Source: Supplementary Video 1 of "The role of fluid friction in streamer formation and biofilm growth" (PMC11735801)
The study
The authors grow Bacillus subtilis (NCIB 3610) biofilms on the smooth, flat floor of rectangular channels under laminar flow (Re = 100-300). Six cases differ in channel height or flow rate, and so in wall shear stress. The medium is dilute LB in tap water, recirculated and aerated.

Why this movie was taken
It animates the growth series over seven days (156 h), one shear stress after another, from about 0.07 to 0.7 Pa, after opening text cards. Biofilms were scanned unstained, with the flow running, by optical coherence tomography, first 2 h after inoculation and then every 12 h. Each image is a top-view map computed from a scan, not a photograph: colour gives the height of the highest biofilm above the floor, from dark purple (0) to yellow (300 µm). Voids underneath are not shown. The scanned field is 10 x 10 mm; in the paper's height maps flow runs left to right. Labels need care: the bar reads "2 micron", which does not fit this field (probably 2 mm), and "Case 6" appears with 0.17 Pa, whereas the paper's table gives 0.67 Pa.

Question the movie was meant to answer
How do the height, shape and distribution of biofilm on the floor change with time, if at all, and do they differ between wall shear stresses?

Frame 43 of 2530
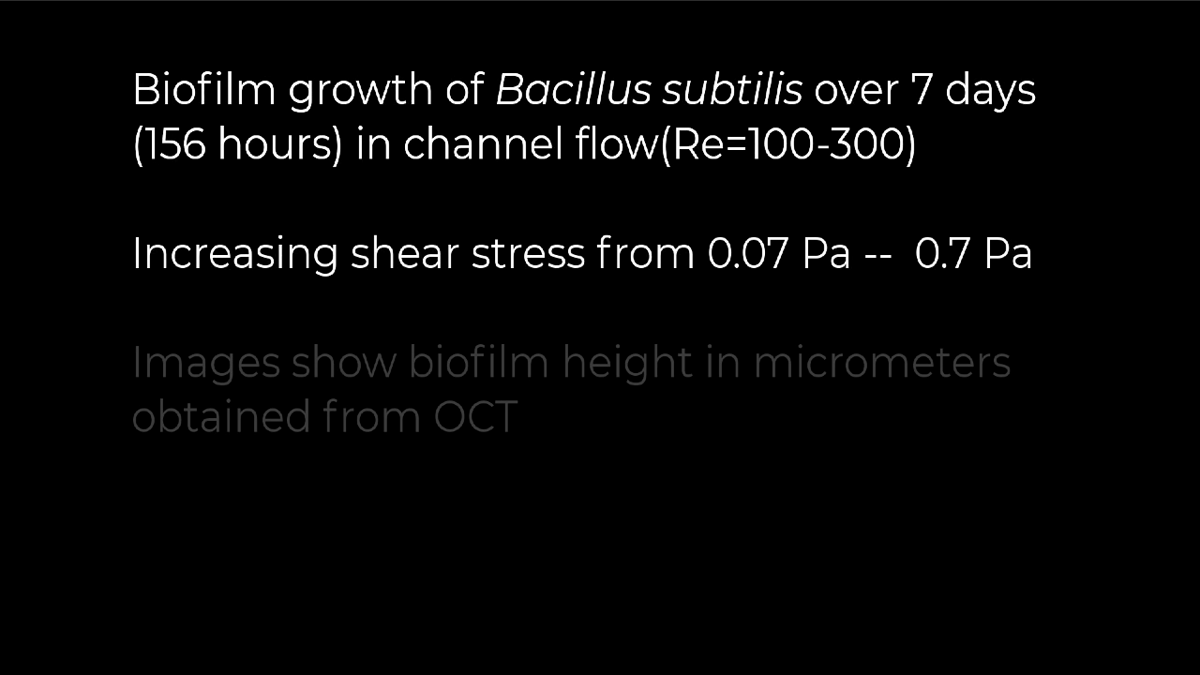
Bacillus subtilis NCIB 3610 is an undomesticated, biofilm-forming strain. From other work, its motile rods can settle on a surface, switch off flagellar genes and grow as chains, held together by a secreted matrix of exopolysaccharide and TasA protein fibres, with BslA forming a water-repellent coat in colonies and pellicles. That matrix makes the community viscoelastic, so it can stretch or creep under load before it tears.

Here the cells colonise a smooth channel floor beneath recirculating, aerated dilute LB. Laminar flow acts on them in two opposing ways: it renews nutrients and oxygen at the biofilm surface, and it drags on whatever protrudes. Local height should therefore reflect the balance of attachment, growth and matrix production against deformation and detachment. By raising wall shear stress about tenfold, the experiment asks where that balance settles over seven days. Because channel height and flow rate also vary, nutrient supply may change along with drag.

No biofilm is visible yet: the frame is a text card announcing 156 h of growth, 0.07 to 0.7 Pa, and height measured by OCT. It says nothing about attachment or coverage; the first scan, 2 h after inoculation, will provide the starting state.

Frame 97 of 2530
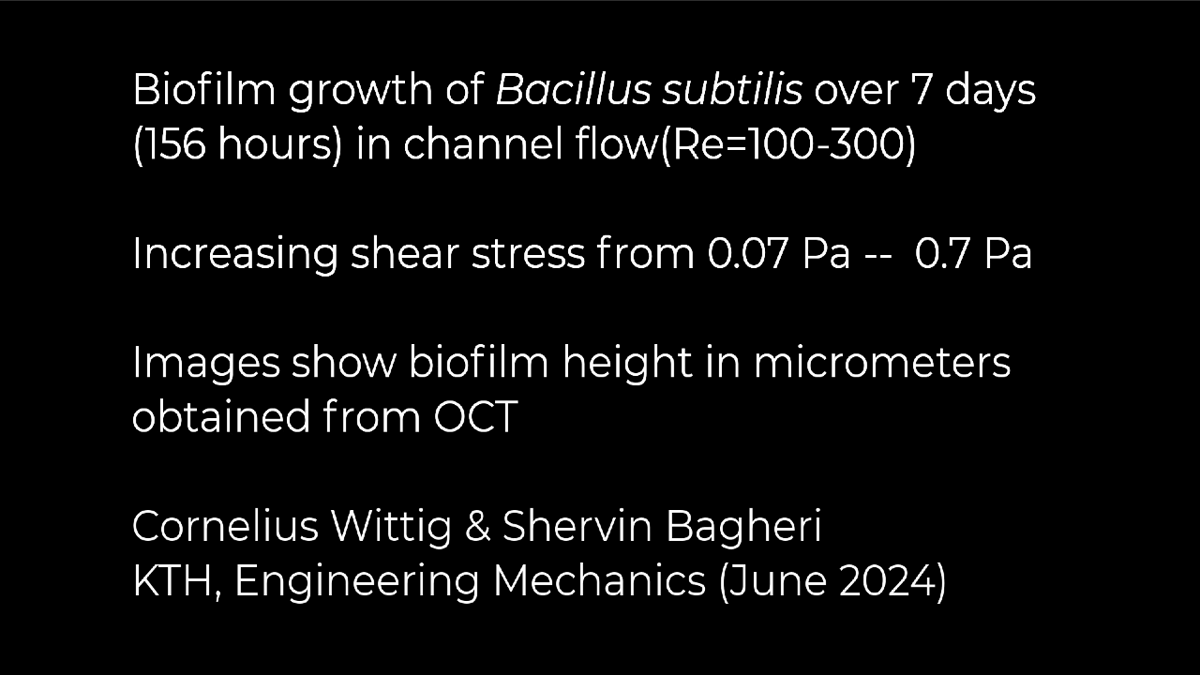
The biofilm has still not been shown: the title card only finishes with the authors' credits, so no biological time has passed and nothing can be said yet about attachment or growth.

The card's statement that the maps give height from OCT does set what the coming scans can reveal. Unstained OCT detects light scattered by cells and matrix together, so a rise in height will not by itself separate cell division from matrix secretion and swelling, or from a layer lifting off the floor over a hidden void. Likewise, a loss of height could mean detachment, or a soft biofilm being flattened by the flow. With 12 h between scans, several rounds of growth and loss could also pass unseen, so each map will show the net result.

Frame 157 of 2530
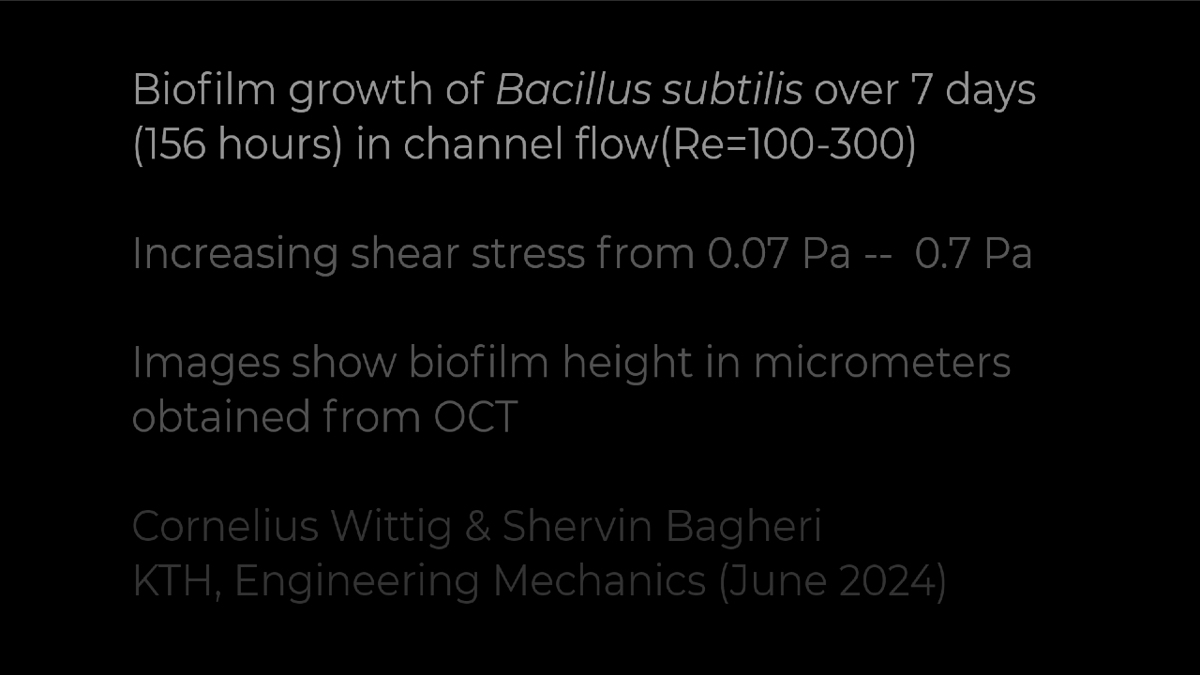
The biofilm has still not been shown: the title card is only fading out, so no biological time has passed and the cells' attachment, growth and loss remain untested.

The first map should be read with scale in mind. A B. subtilis rod is a little under 1 µm wide and a few micrometres long, so scattered founder cells, or a single layer of them 2 h after inoculation, would barely register on a height scale running to 300 µm. A floor that looks bare at that point would therefore not mean that no cells had attached. Conversely, anything standing tens of micrometres tall so early would be too much for a few divisions of single cells, and would more probably be clumps or matrix-bound aggregates that settled from the inoculum.

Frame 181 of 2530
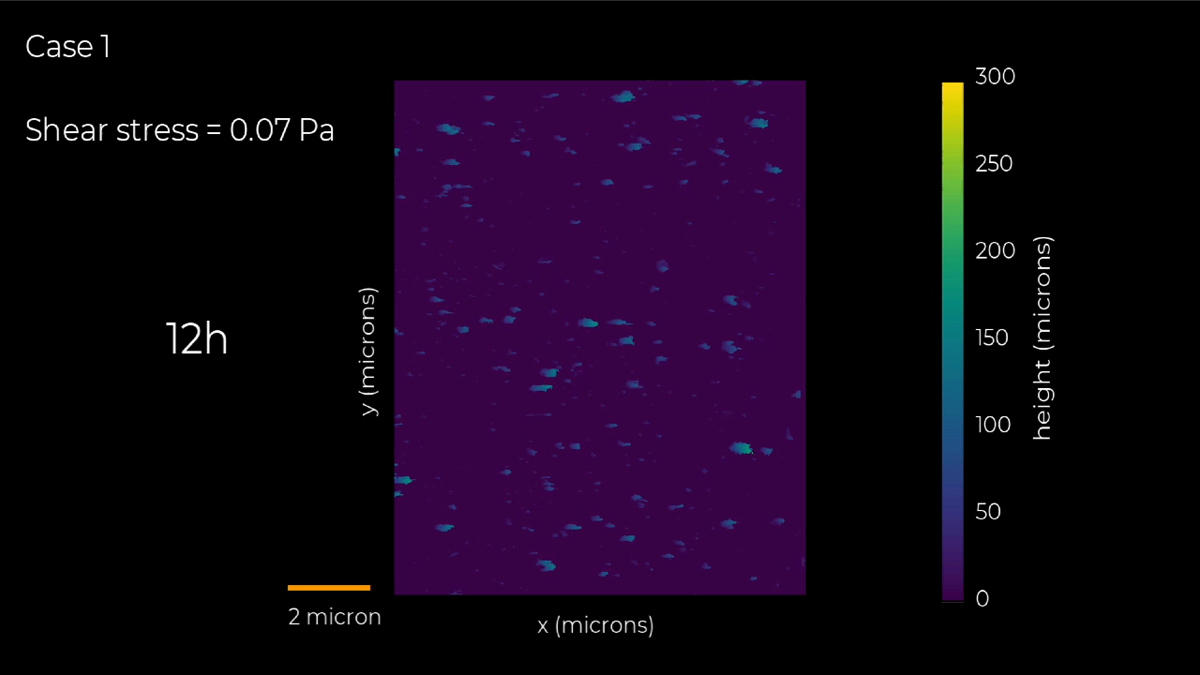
At 12 h under the lowest wall shear stress (0.07 Pa), *B. subtilis* stands as scattered, separate microcolonies, not a continuous film. Most of the floor reads near zero, though it could carry a thin layer of cells. Growth therefore seems concentrated around a limited number of footholds, perhaps chains or clumps that matrix glued in place early. Twelve hours leaves time for many divisions, so the heights of roughly 50 to 170 µm could come from clonal growth, settled aggregates or both.

Flow already shapes these patches: many are elongated along the stream, the largest about half a millimetre if the bar is 2 mm, and several of the bigger ones rise toward their downstream ends. Drag is probably tilting or stretching soft, matrix-bound biomass from an upstream anchor, possibly with a void beneath; preferential growth or capture of cells downstream could also contribute. This first visible map is labelled 12 h, so the 2 h starting state I expected is not available here.

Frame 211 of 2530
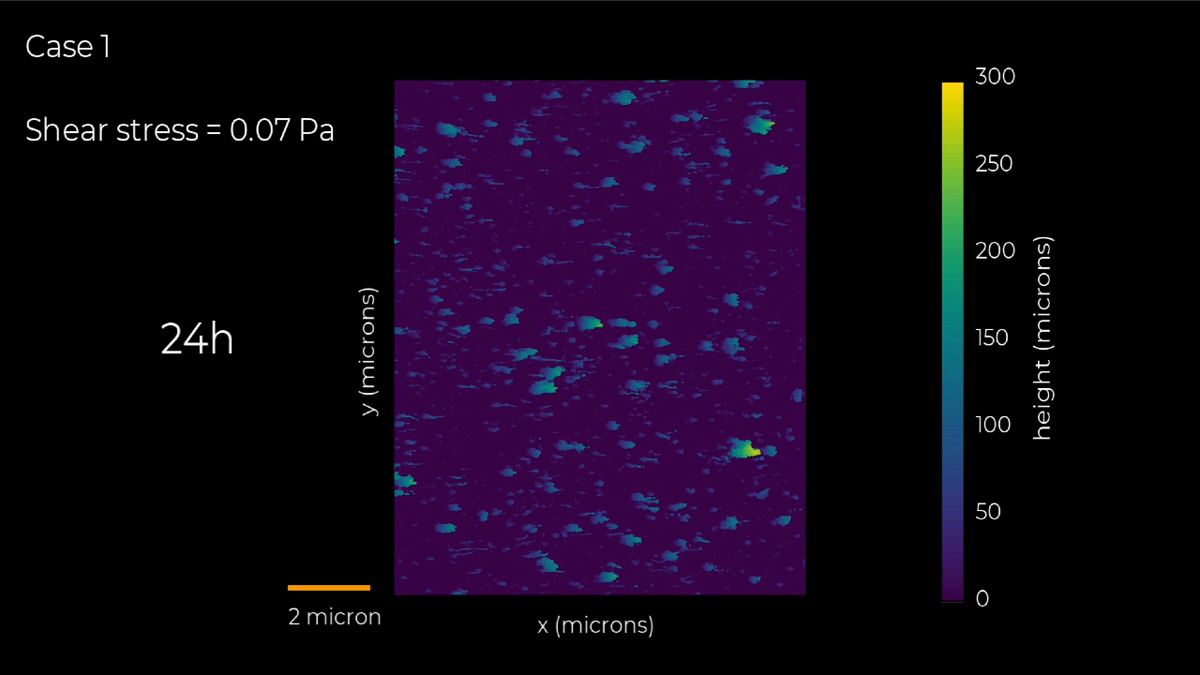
Between 12 and 24 h the attached microcolonies keep their footholds and build on them, while the floor between them fills in. Nearly all the larger patches stay in place, so at 0.07 Pa their matrix anchorage holds even as they become taller and broader. The tallest rises from about 170 to 270 µm or more, far less than unrestricted division over 12 h would allow, so nutrient or oxygen limits inside the clumps, or steady shedding, probably restrain growth.

The greatest height is still at the downstream ends, which supports biomass lifting or stretching from an upstream anchor, though downstream growth is not excluded. Many small patches and thin streaks aligned with the flow have also appeared, around 50 to 100 µm high. They may be founders that were too thin to register at 12 h, or cells reseeded from the recirculating medium. The narrowest streaks are perhaps matrix-bound chains trailing as streamers; comb-like ends could partly reflect flutter during scanning.

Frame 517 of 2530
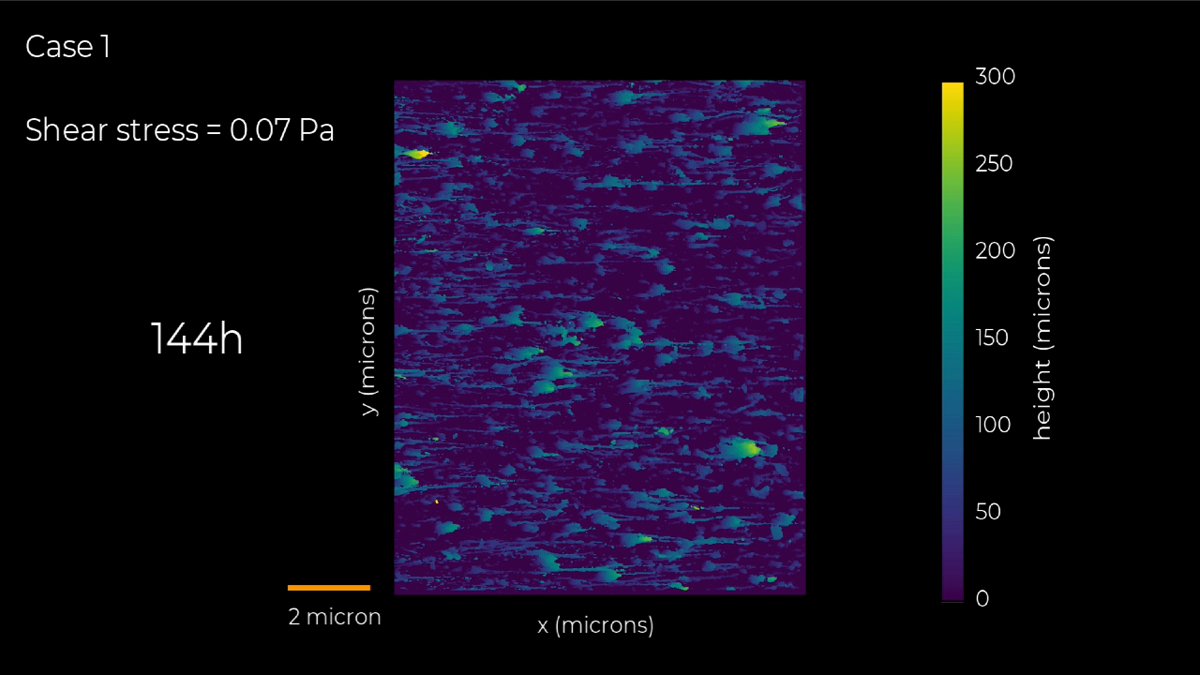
At 0.07 Pa the biofilm passes from expansion to a near-steady architecture, and most of the change is over by about 60 h. Between 24 and 60 h the share of floor standing above 30 µm triples, from about 9 to 27%, as the microcolonies broaden and many trail long, thin streamers downstream, some about a millimetre long and roughly 50 to 120 µm high. Probably new matrix and cell chains are drawn out by drag, with viscoelastic creep adding length.

From 60 to 144 h that share stays between about 26 and 30%, the same patches keep their footholds, and the tallest microcolony slowly loses peak height, from about 290 to 255 µm. Growth is therefore roughly balanced, perhaps by small-scale shedding, flattening, nutrient or oxygen limitation, or sporulation; the maps cannot separate these. Bare-reading lanes persist, so the patches never merge into a continuous film.

One exception is a clump at the upstream edge. It stands just over 200 µm until 72 h and thickens to about 245 µm by 96 h; then by 108 h its tall part lies about 0.3 mm farther downstream and reads 300 µm or more, where it remains. Drag probably pulled part of it loose and folded or lifted it without carrying it away, although a fresh clump arriving from upstream would look similar.

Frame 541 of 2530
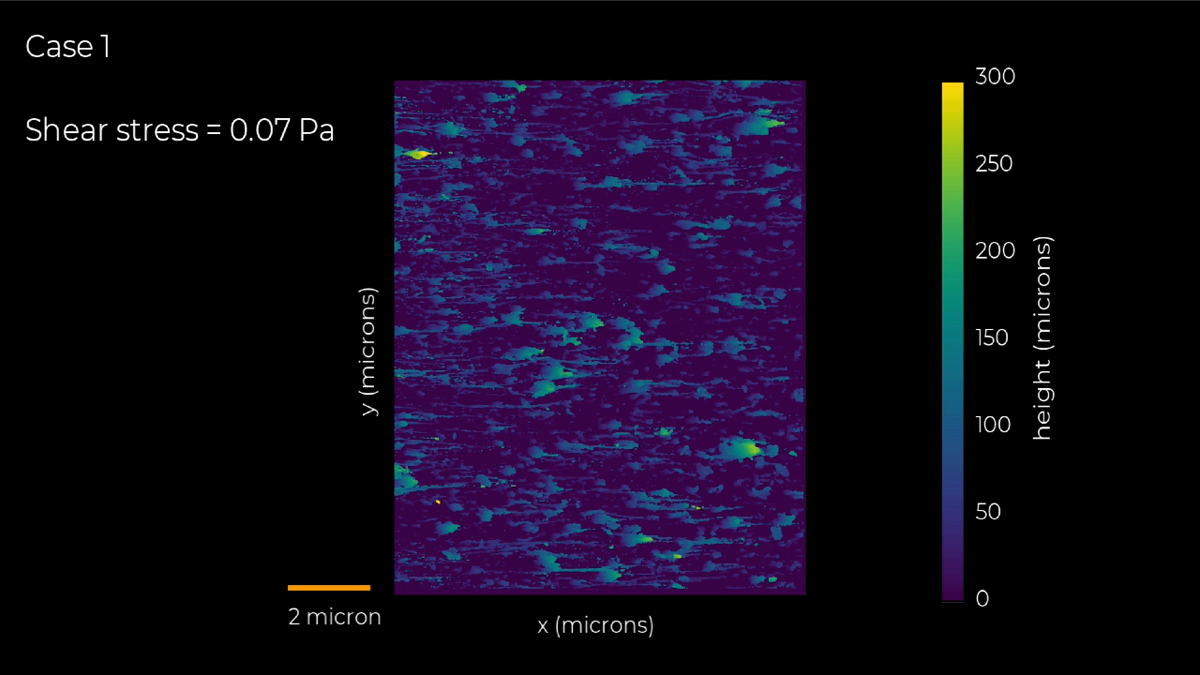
The biofilm at 0.07 Pa holds its steady architecture through what is probably the last scan, 156 h: the map differs slightly from the 144 h one, but its time label is missing. The large microcolonies keep their footholds and nearly the same heights, the tall patch near the upstream edge persists, and streamers still trail along the same lanes with bare-reading floor between them. Only fine details differ, mainly along streamer edges and in a few small, tall spots. These could be free ends moving in the flow, or slight local growth and loss.

No large patch has torn away, so at this stress the matrix anchors mature clumps without visible large-scale sloughing, at least at the scan times. The cells need not be idle: division and matrix secretion could continue if erosion removes biomass as fast as it forms, but dormancy or sporulation would give the same static map.

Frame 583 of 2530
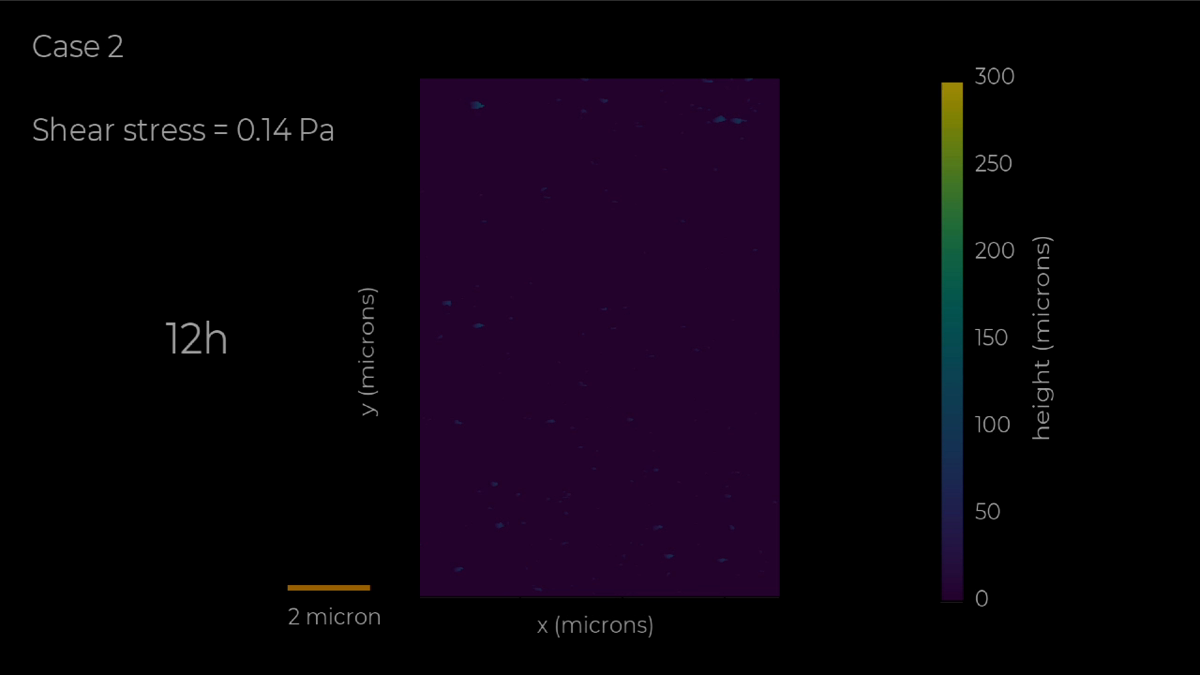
A new biofilm is starting in a separate experiment at 0.14 Pa, so the nearly empty floor is a young community at 12 h, not the mature 0.07 Pa biofilm torn away. *B. subtilis* again begins as isolated microcolonies, but they look sparser and smaller than at 12 h under half the stress: a few dozen specks, the largest roughly 0.3 mm long if the bar is 2 mm. The larger ones stand perhaps 70 to 120 µm high, judged against the equally dimmed scale because the map is still fading in.

Stronger drag probably lets fewer cells or clumps stay long enough for matrix to anchor them, or strips young growth as it forms. A poorer inoculum or chance settlement could look the same, and a thin cell layer may still cover the bare-reading floor. Some patches are slightly elongated along the flow, but no long streamers are evident yet. Later scans should show whether this is only a delay or a lasting limit.

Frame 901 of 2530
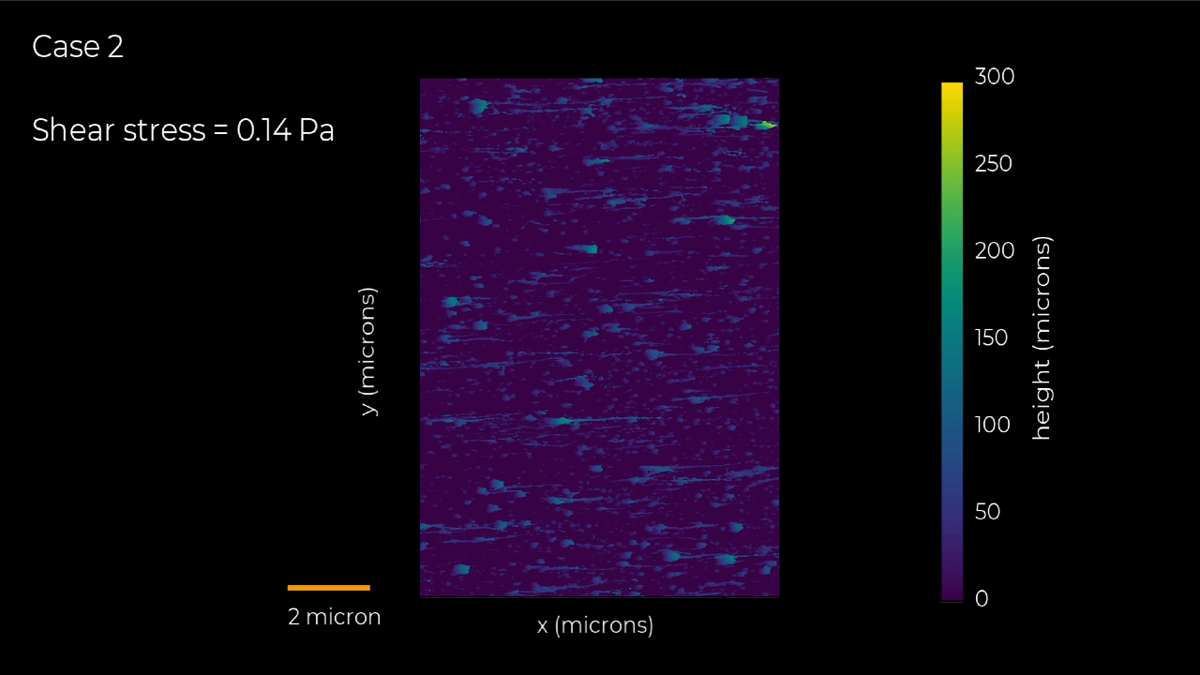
At 0.14 Pa, *B. subtilis* overcomes its sparse start and builds a streamer-rich biofilm, so the shortage at 12 h was mainly a delay in establishment. By 36 h the founder microcolonies have thickened on their original footholds. Through 72 h many more patches and flow-aligned streamers fill in downstream and between them, some about 2 mm long if the bar is 2 mm. Thin founders reaching detectable height, cells reseeded from the medium, and matrix creeping under drag could all contribute.

After 72 h the layout barely changes, again suggesting that growth is balanced by loss or has slowed. Most biomass stands about 50 to 150 µm high, and bare-reading lanes persist.

Two tall structures appear between scans and then stay: one in mid-field between 60 and 72 h, and one of about 250 µm or more near the downstream edge between 96 and 120 h. Such abrupt height suggests captured clumps or lifted flaps more than local division. No large patch is visibly lost.

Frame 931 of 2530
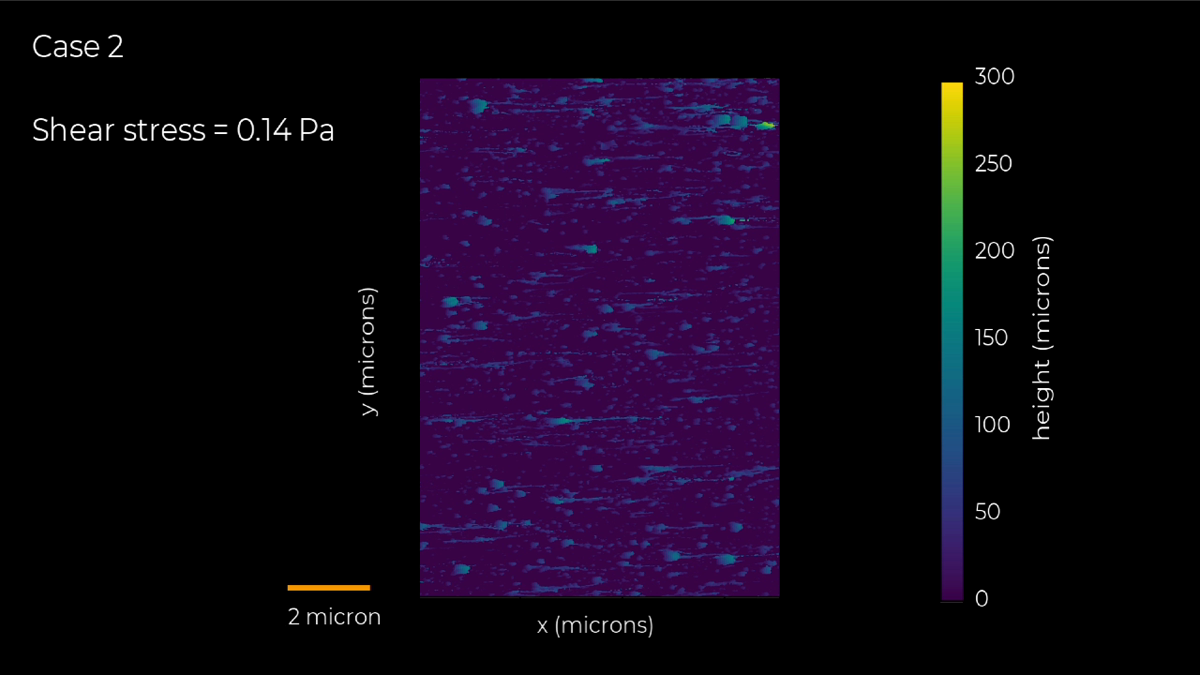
The biofilm at 0.14 Pa keeps its mature architecture through what is probably the 156 h scan (the time label is missing). The microcolonies hold the same footholds at nearly the same heights, both late-arriving tall structures remain, and streamers trail along the same lanes. The few changes are small: one patch near the downstream edge now has a few tall specks trailing behind it, perhaps a loose tail lifting or fluttering in the flow, or newly snagged material, and some streamer edges shift.

Doubling the stress therefore slowed the start but did not prevent a stable end state, which both biofilms largely reached by about 60 to 72 h. The matrix, once established, apparently carries the added drag without large-scale sloughing at the scan times. The level at which each biofilm settles differs strongly, however. Patches are about as closely spaced here as at 0.07 Pa, but the larger ones are much smaller and lower, so only about 9% of the floor stands above 30 µm instead of about 26%, and the height averaged over the floor is about a third. Stronger drag may cap how far each microcolony grows, although one run per stress cannot exclude differences in inoculum or nutrient supply.

